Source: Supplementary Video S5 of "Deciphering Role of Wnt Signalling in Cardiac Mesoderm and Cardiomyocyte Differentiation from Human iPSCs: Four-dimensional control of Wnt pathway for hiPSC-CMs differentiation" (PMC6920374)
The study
The authors turn human induced pluripotent stem cells into heart muscle cells (cardiomyocytes) by activating Wnt signalling with the GSK3β inhibitor CHIR99021, given at one dose for 24 h and at a lower dose or none for the next 48 h, and then blocking Wnt with IWR1. They vary doses, insulin and culture format.

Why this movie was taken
It belongs to the part that tries the protocol in suspension instead of in monolayers. Cells in low-binding plates formed spheroids for 3 days before CHIR (3–6 µM, then 0–2 µM) and IWR1 (5 µM). The movie shows such spheroids after differentiation, in a single transmitted-light view with no fluorescent marker, at 10x magnification; Video S6 is the 40x counterpart. The cell line, exact CHIR doses, insulin use and day of filming are not stated for this movie. No clock or scale bar is visible in the frames seen; frame interval and duration are not given.

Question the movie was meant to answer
After differentiation in suspension, do the spheroids show any spontaneous activity, and if so, which ones and in what pattern over time?

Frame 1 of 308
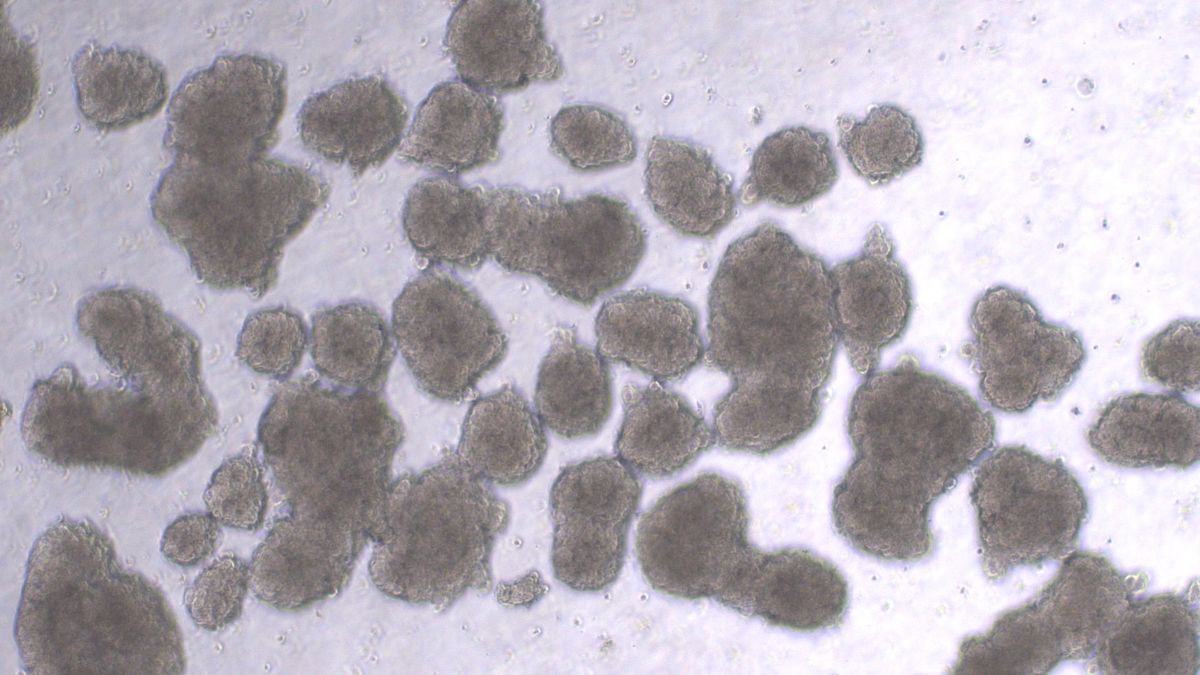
The culture holds free-floating aggregates of cells derived from human iPSCs that have been pushed through mesoderm by Wnt activation (CHIR) and then toward the cardiac fate by Wnt inhibition (IWR1). Many spheroids remain separate and rounded, while others form two- or three-lobed, dumbbell or curved bodies with narrow waists. These probably arose when spheroids touched and their cells adhered through cadherins, merging without fully rounding up. The larger bodies transmit little light because they are many cells thick; their bumpy rims show individual surface cells, and a few loose cells or fragments lie between them.

In iPSC-derived cardiomyocytes generally, spontaneous depolarisation opens calcium channels, calcium release activates the sarcomeres, and gap junctions pass the excitation to neighbours, so a connected aggregate can contract as a unit. Non-cardiac cells would not beat, and without a marker their share here is unknown. The movie therefore tests function: which aggregates shorten rhythmically, whether fused lobes contract together, and whether separate spheroids keep their own rhythm.

At this moment the aggregates look cohesive and largely intact, but one still image cannot distinguish rest from contraction, or cardiac from non-cardiac tissue. Repeated inward movement of a rim, followed by relaxation, would be the evidence for beating.

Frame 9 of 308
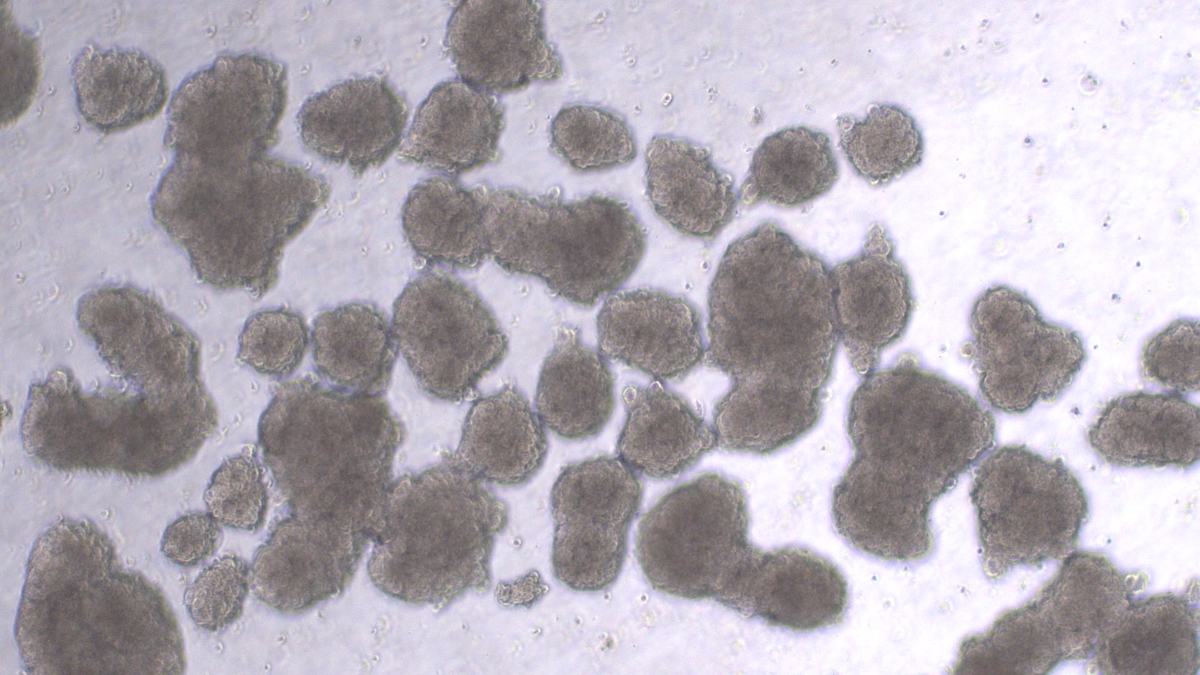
The curved, fused aggregate relaxes in this interval, probably from a contraction already under way when filming began. Its cells hold a drawn-up shape until frame 5. Then the lower arm swings back down, its knobbly tip moves outward, and the cleft opens and deepens by frame 8. As calcium is pumped away and cross-bridges detach, stretched matrix and cell junctions would recoil like this, and a bent body would release its arms rather than expand evenly. The two-lobed body beside it is still, which argues against a jolt of the dish or a stage shift.

Other aggregates act on their own schedules. An elongated fused body above the centre also settles back, while the large central fused mass, the spheroid pressed against it and a dumbbell-shaped body begin to draw in by frame 9. Opposite phases at one moment suggest local pacemakers, not one common drive. A whole cycle has not yet been seen, so slow drift remains possible, and images are missing from about frame 6, which makes these movements look more abrupt than they were.

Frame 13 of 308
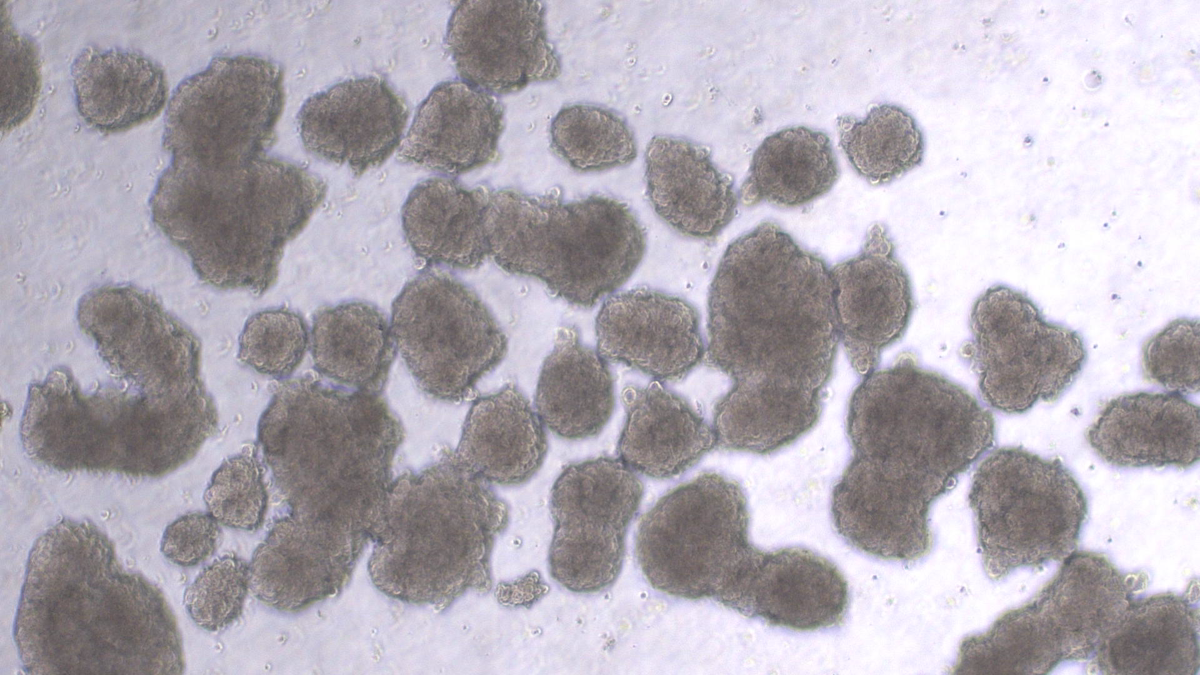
Several fused aggregates run through contraction here, each at a different phase. The large central mass, with the spheroid pressed against it, reaches its shortened shape near frame 10 and relaxes by frame 13. The dumbbell shortens and releases over about the same frames. In the last step the two-lobed aggregate begins to contract: its upper lobe swings toward the waist and its pointed side lobe draws back toward the core. Inward rim movement followed by return is what shortening and releasing sarcomeres produce in a cohesive body, and the return in the central mass completes a cycle that drift would not.

The main central mass and its neighbour move together, which suggests that they are mechanically, perhaps electrically, joined; the smallest spheroids touching them could simply be pushed.

The curved aggregate stays relaxed with its cleft open. The change between frames 12 and 13 is large across the whole field because a run of images is missing there, so its abruptness does not give a contraction speed.

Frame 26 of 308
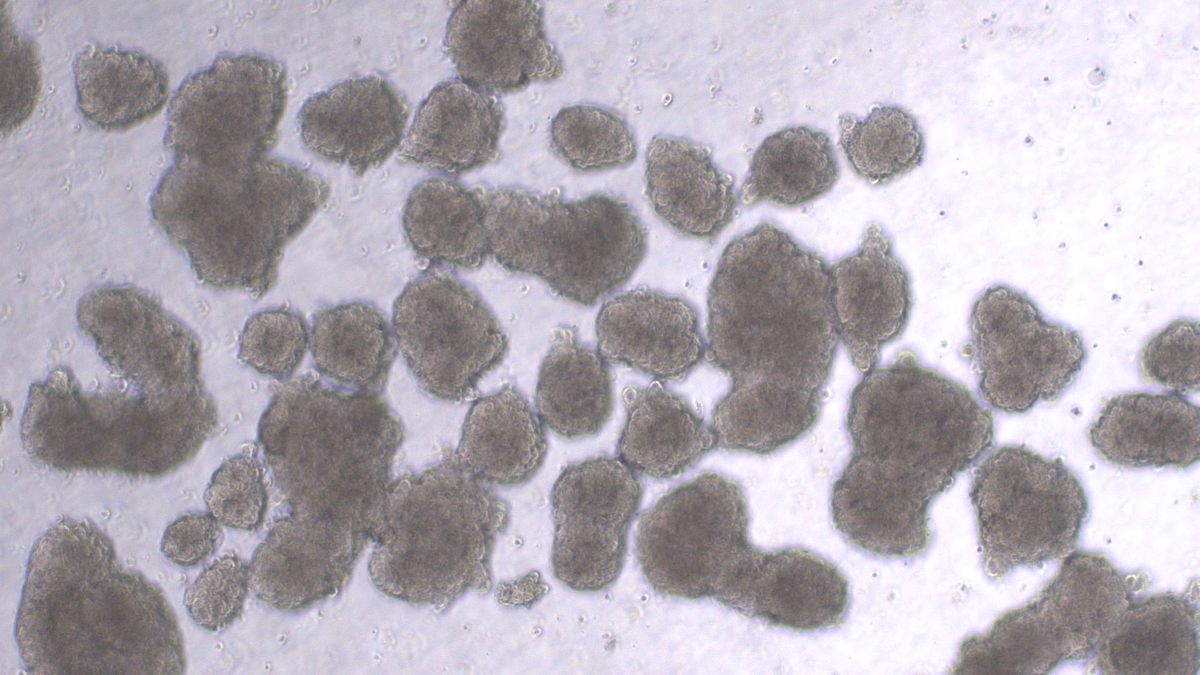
The curved aggregate performs a complete beat inside this interval. From frame 16 its lower arm lifts, the notch fills and the knobbly tip tucks inward; it stays drawn up to about frame 22 and is open again by frame 25. Together with the release seen at the start, this is active shortening and elastic recoil at the same place twice, which makes drift unlikely. In iPSC-derived cardiomyocytes generally, a calcium rise drives the shortening and calcium removal ends it.

The two-lobed aggregate also relaxes near the end: its pointed lobe and lower tip extend and its upper lobe swings back. It began shortening before the curved body and finishes just after it, so the two overlap without sharing a start.

Small bodies take part as well. An oval single spheroid in the row above the tall fused body shortens along one axis from about frame 15 and is relaxing by frame 24, and as the interval ends the tall fused body, the spheroid attached to it, and the elongated aggregate start to contract. Contractile tissue is therefore not limited to a few fused bodies.

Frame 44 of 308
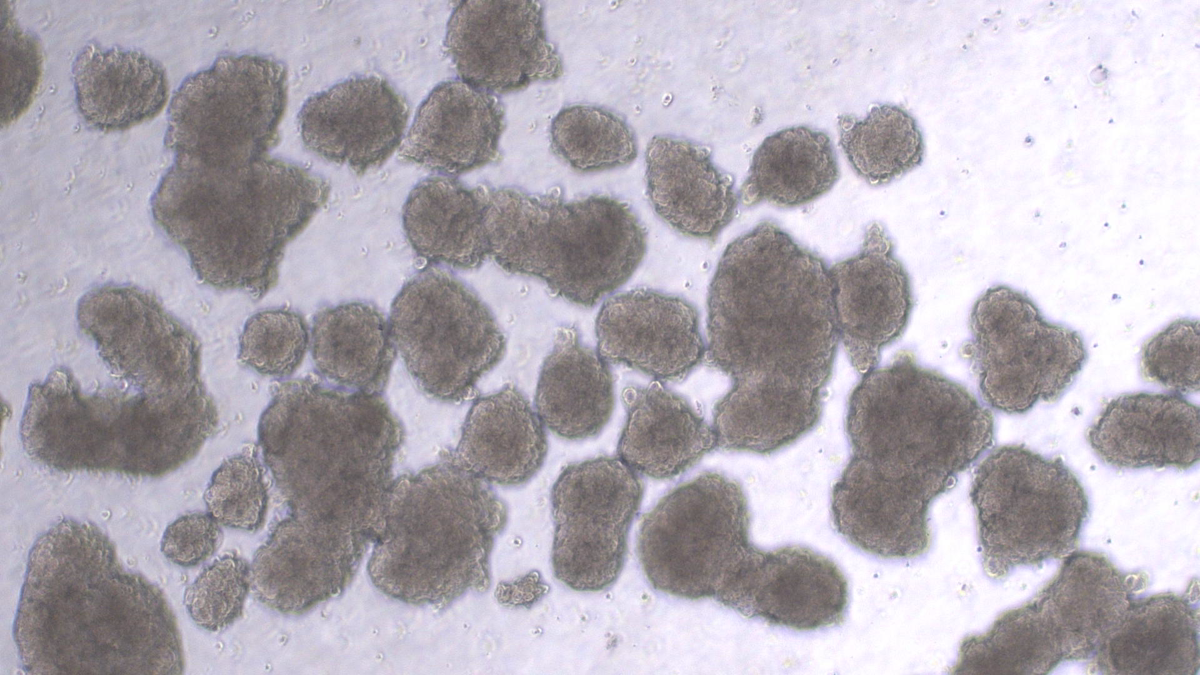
The beating now passes to other aggregates while the curved and two-lobed bodies rest. The elongated body is bent toward its upper side by frame 30 and relaxes by about 41. The dumbbell draws its two ends together from frame 30 and starts to let go near 41. From frame 35 the large central mass, the spheroid pressed against it and a small spheroid touching its lower lobe shorten together and stay shortened to the end. A rise, a held phase and a return in bodies that do not touch is what separate groups of coupled cardiomyocytes would do, each driven by its own pacemaking cells.

The central mass and its neighbours have now moved together twice, so force passes through their contacts, whether or not gap junctions carry excitation across too.

The curved body keeps its cleft open from frame 25 onward and the two-lobed body keeps its pointed lobe out. Their stillness is a pause after a completed contraction, when cytosolic calcium would be low, not evidence that their muscle is inactive.

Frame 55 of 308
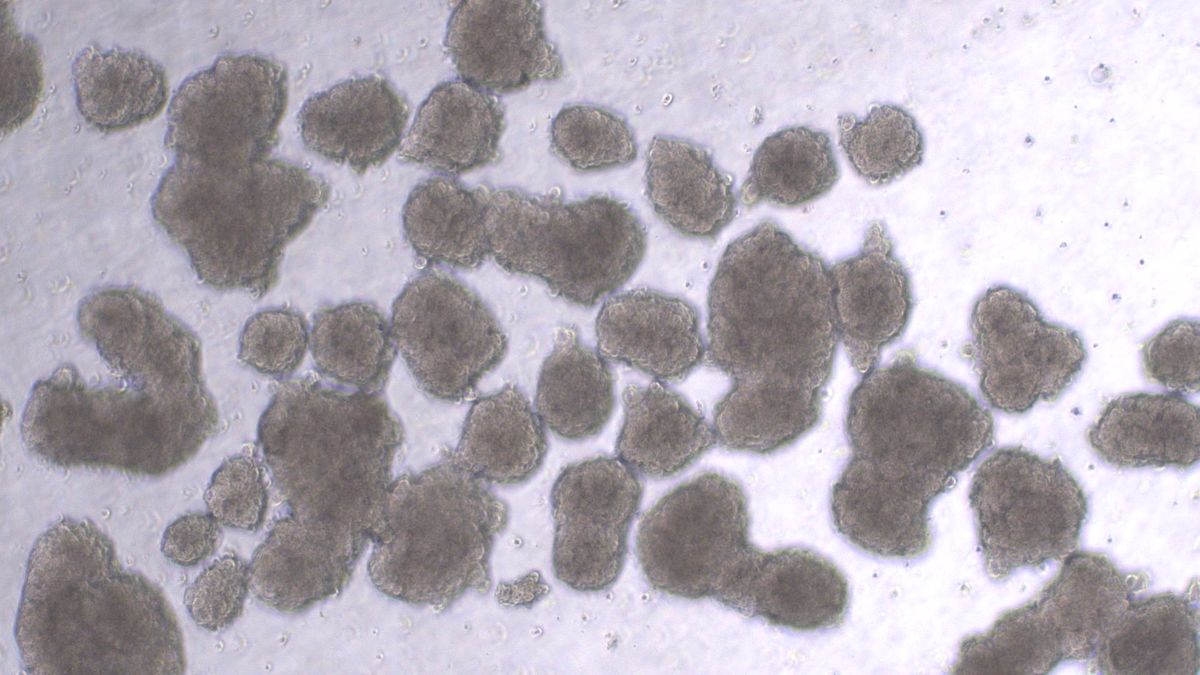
The curved aggregate contracts again at the end of the interval. Its cells hold the open shape until about frame 50; then the lower arm lifts, the notch fills and the upper tip draws slightly toward it, narrowing the cleft by frame 55. The bend hardly moves, so the lower arm swings around it as a hinge, which fits sarcomere shortening in one part of a cohesive body better than floating. Counting missing images, this onset comes about 80 camera frames after the last.

The two-lobed neighbour keeps its side lobe and lower tip extended throughout, so the curved body moves without it. With no tissue bridge visible between them, they probably lack gap-junction coupling and follow separate pacemakers.

Elsewhere the central mass and its attached spheroids begin to relax near frame 52. The triangular spheroid beside the tall fused body and a larger single spheroid farther out each start to shorten near 48, and the oval spheroid contracts a second time near 53. The last two are about as well separated as spheroids get here, so each probably contains its own pacemaking cells.

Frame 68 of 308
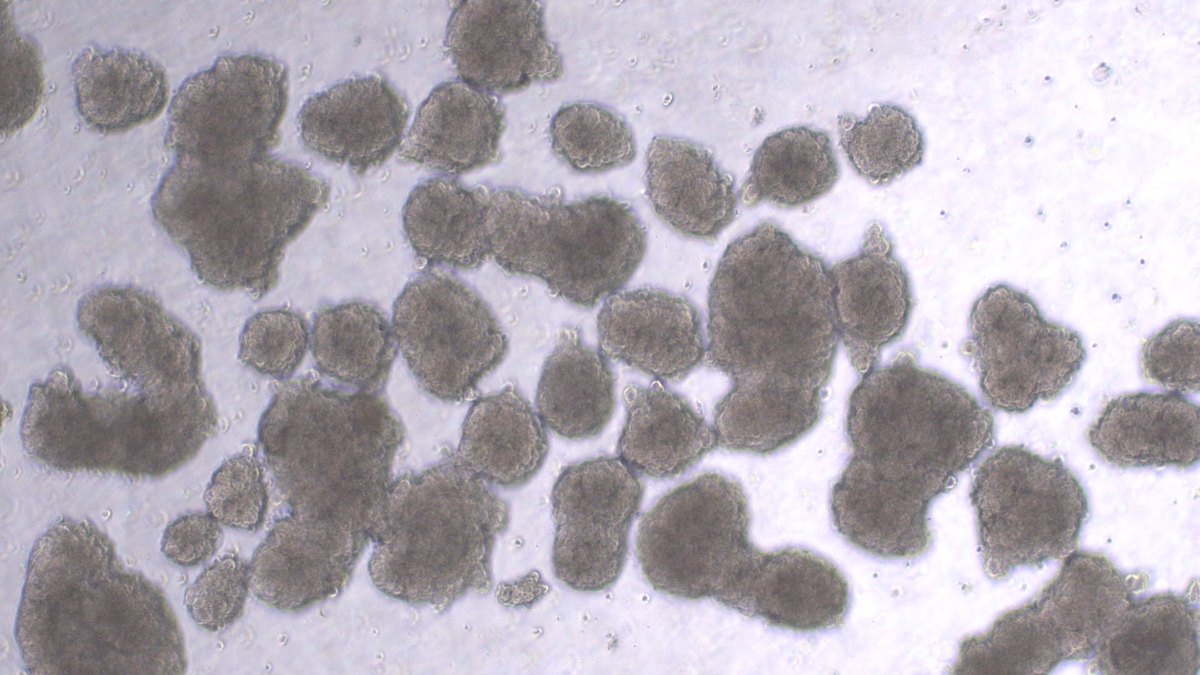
The curved aggregate relaxes here, completing the cycle that began at the end of the last interval. Its cells hold the narrowed cleft to about frame 63, then the lower arm sinks back, the notch reopens and the knobbly tip stands clear by frame 68. As calcium is cleared and cross-bridges detach, stretched matrix and cell junctions would restore this shape. A held contraction followed by a fuller rest is the time course expected of heart tissue, and hard to explain by drift.

The two-lobed neighbour keeps its side lobe and lower tip extended throughout, again supporting independent pacing.

Several other bodies also complete contractions. The central mass and its attached spheroids return to rest by about frame 60, the triangular spheroid follows, and the oval spheroid and the larger single spheroid beyond the tall body relax near the end. A three-lobed body near them shortens from about frame 60 while they hold or release. Activity is therefore widespread, with each body or touching group keeping its own phase.

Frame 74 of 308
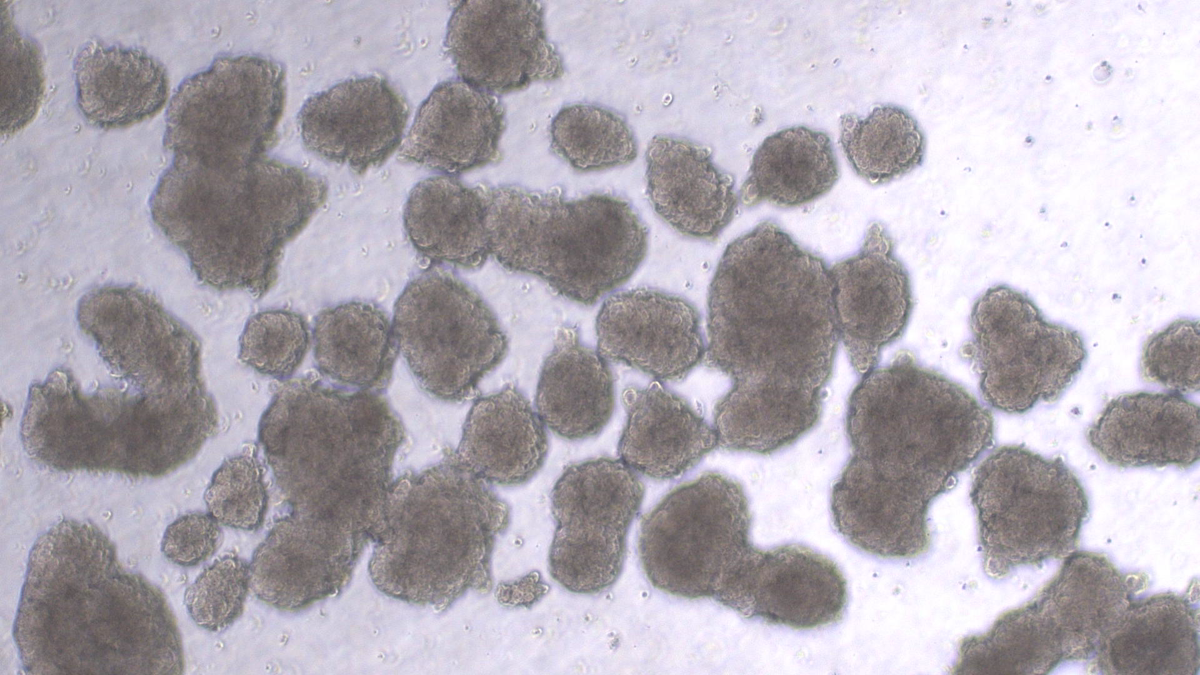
Many aggregates contract almost at once here. The two-lobed aggregate leads: from frame 69 its upper lobe and outer flank swing over, its pointed lobe draws back slightly and its lower tip rises, the same pattern as in its first contraction. The elongated body begins to bend near frame 72, and by frame 74 the dumbbell has drawn both ends toward each other. A rounded spheroid beside the two-lobed body's upper lobe shifts and shortens too. Repetition of each body's own pattern identifies these as further beats of tissue already seen to contract.

The dumbbell's shortening along its axis is what sarcomeres would produce in a cohesive body, whereas drift would carry both ends the same way. Different bodies deform in different directions, so no stage movement explains this.

The crowding need not mean a shared pacemaker: these bodies beat apart earlier, images are missing most heavily here, and events that follow one another are compressed into a few frames. The curved aggregate keeps its cleft open, resting after its last cycle, so even now not every body joins in.

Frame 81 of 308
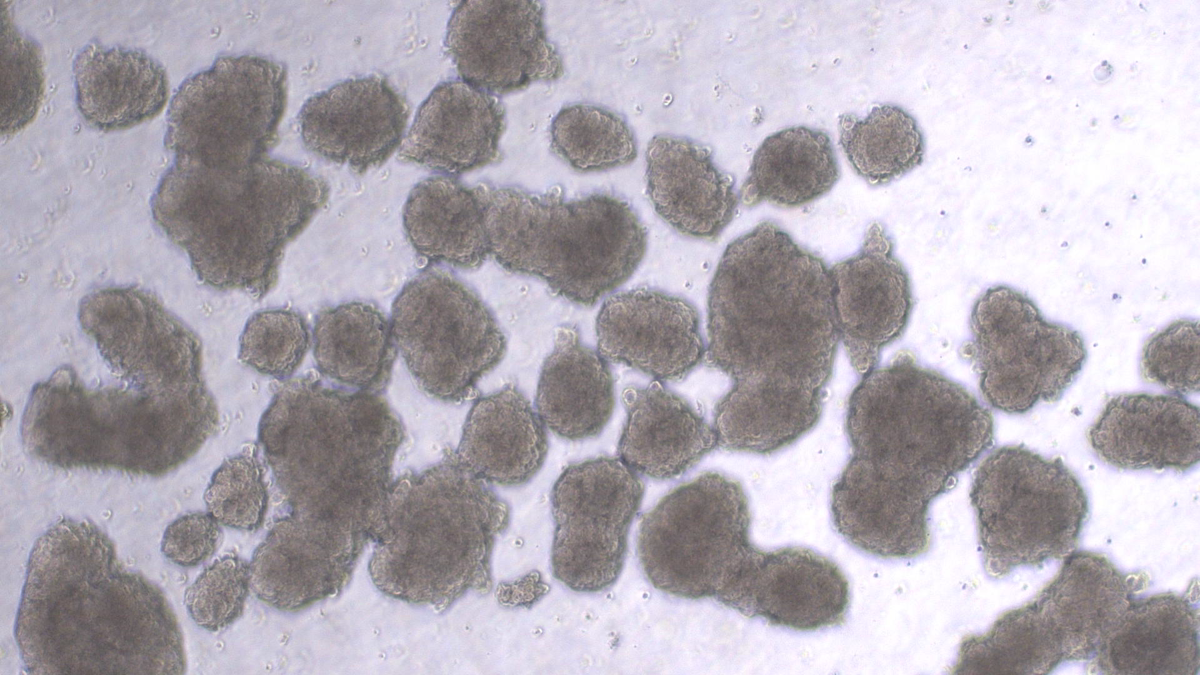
The curved aggregate contracts again at the end of the interval. Its shape holds until frame 79; then the lower arm lifts, the notch fills, the knobbly tip tucks in and the upper tip draws slightly inward. The same bend taking the same shape argues for active tension in linked cells over drift. Counting missing images, about 77 camera frames separate this onset from the last, close to the 80 before it, so its pacemaking is nearly regular although the beats look unevenly spaced in the file.

Meanwhile the bodies that contracted just before let go. The two-lobed aggregate's pointed lobe and lower tip extend again and its upper lobe swings back by frame 81, completing its second beat, and the dumbbell's ends move apart. The elongated body is shortened by frame 75 and only starts to straighten at the end.

One body shortens as others lengthen, so they are not paced together. The large single spheroid beyond the tall fused body and a dumbbell-like cluster of neighbours also move, which shows that beating is common among the aggregates.

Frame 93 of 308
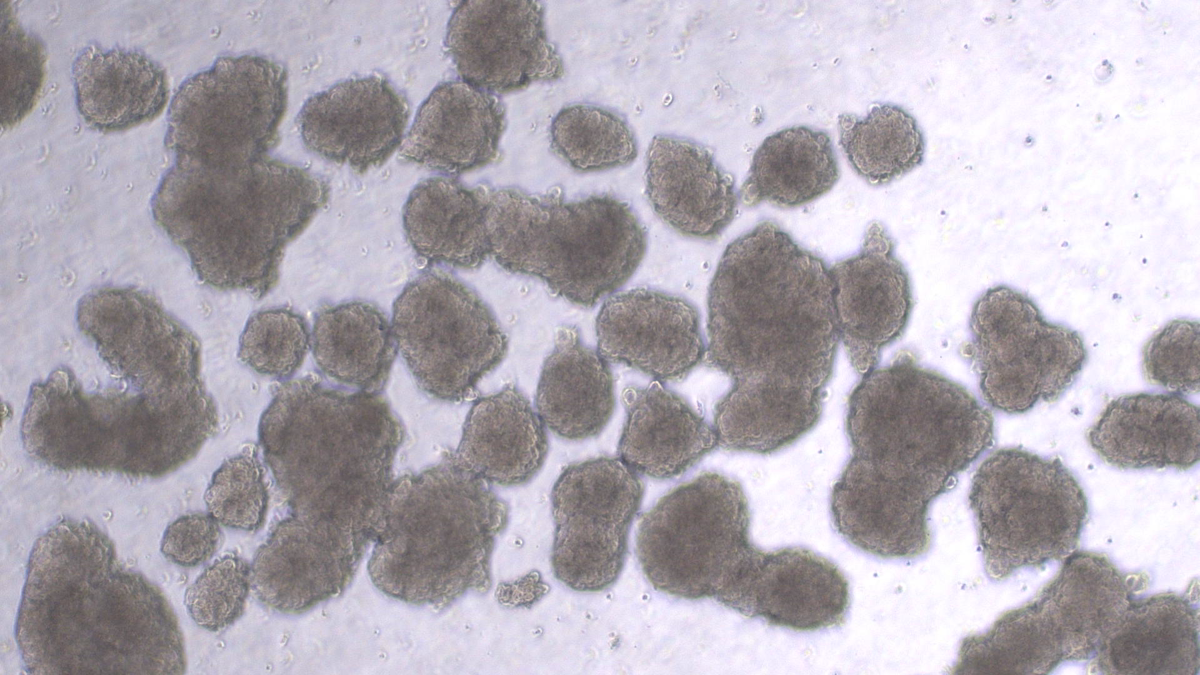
The curved aggregate relaxes here, completing another contraction. It is still drawn up until about frame 87, then the lower arm sinks, the notch reopens and the cleft is deep again by frame 93. As actin-myosin cross-bridges let go, recoil of the tissue would pull the bulging cells back out of the cleft. The same bend returning to a similar open shape suggests one connected group of cardiomyocytes working repeatedly in the same place, though the strength of its coupling cannot be seen.

The large central mass starts its third contraction near frame 89, as the curved body is letting go. Its lower lobe, the spheroid pressed against it and a small spheroid touching it shorten with it once more. Touching tissues thus share their timing while the separate curved body does not.

The oval spheroid and the larger single spheroid beyond the tall fused body also contract from frames 81-82 and stay shortened for most of the interval. The two-lobed neighbour rests with its pointed lobe extended, and the elongated body and dumbbell finish relaxing.

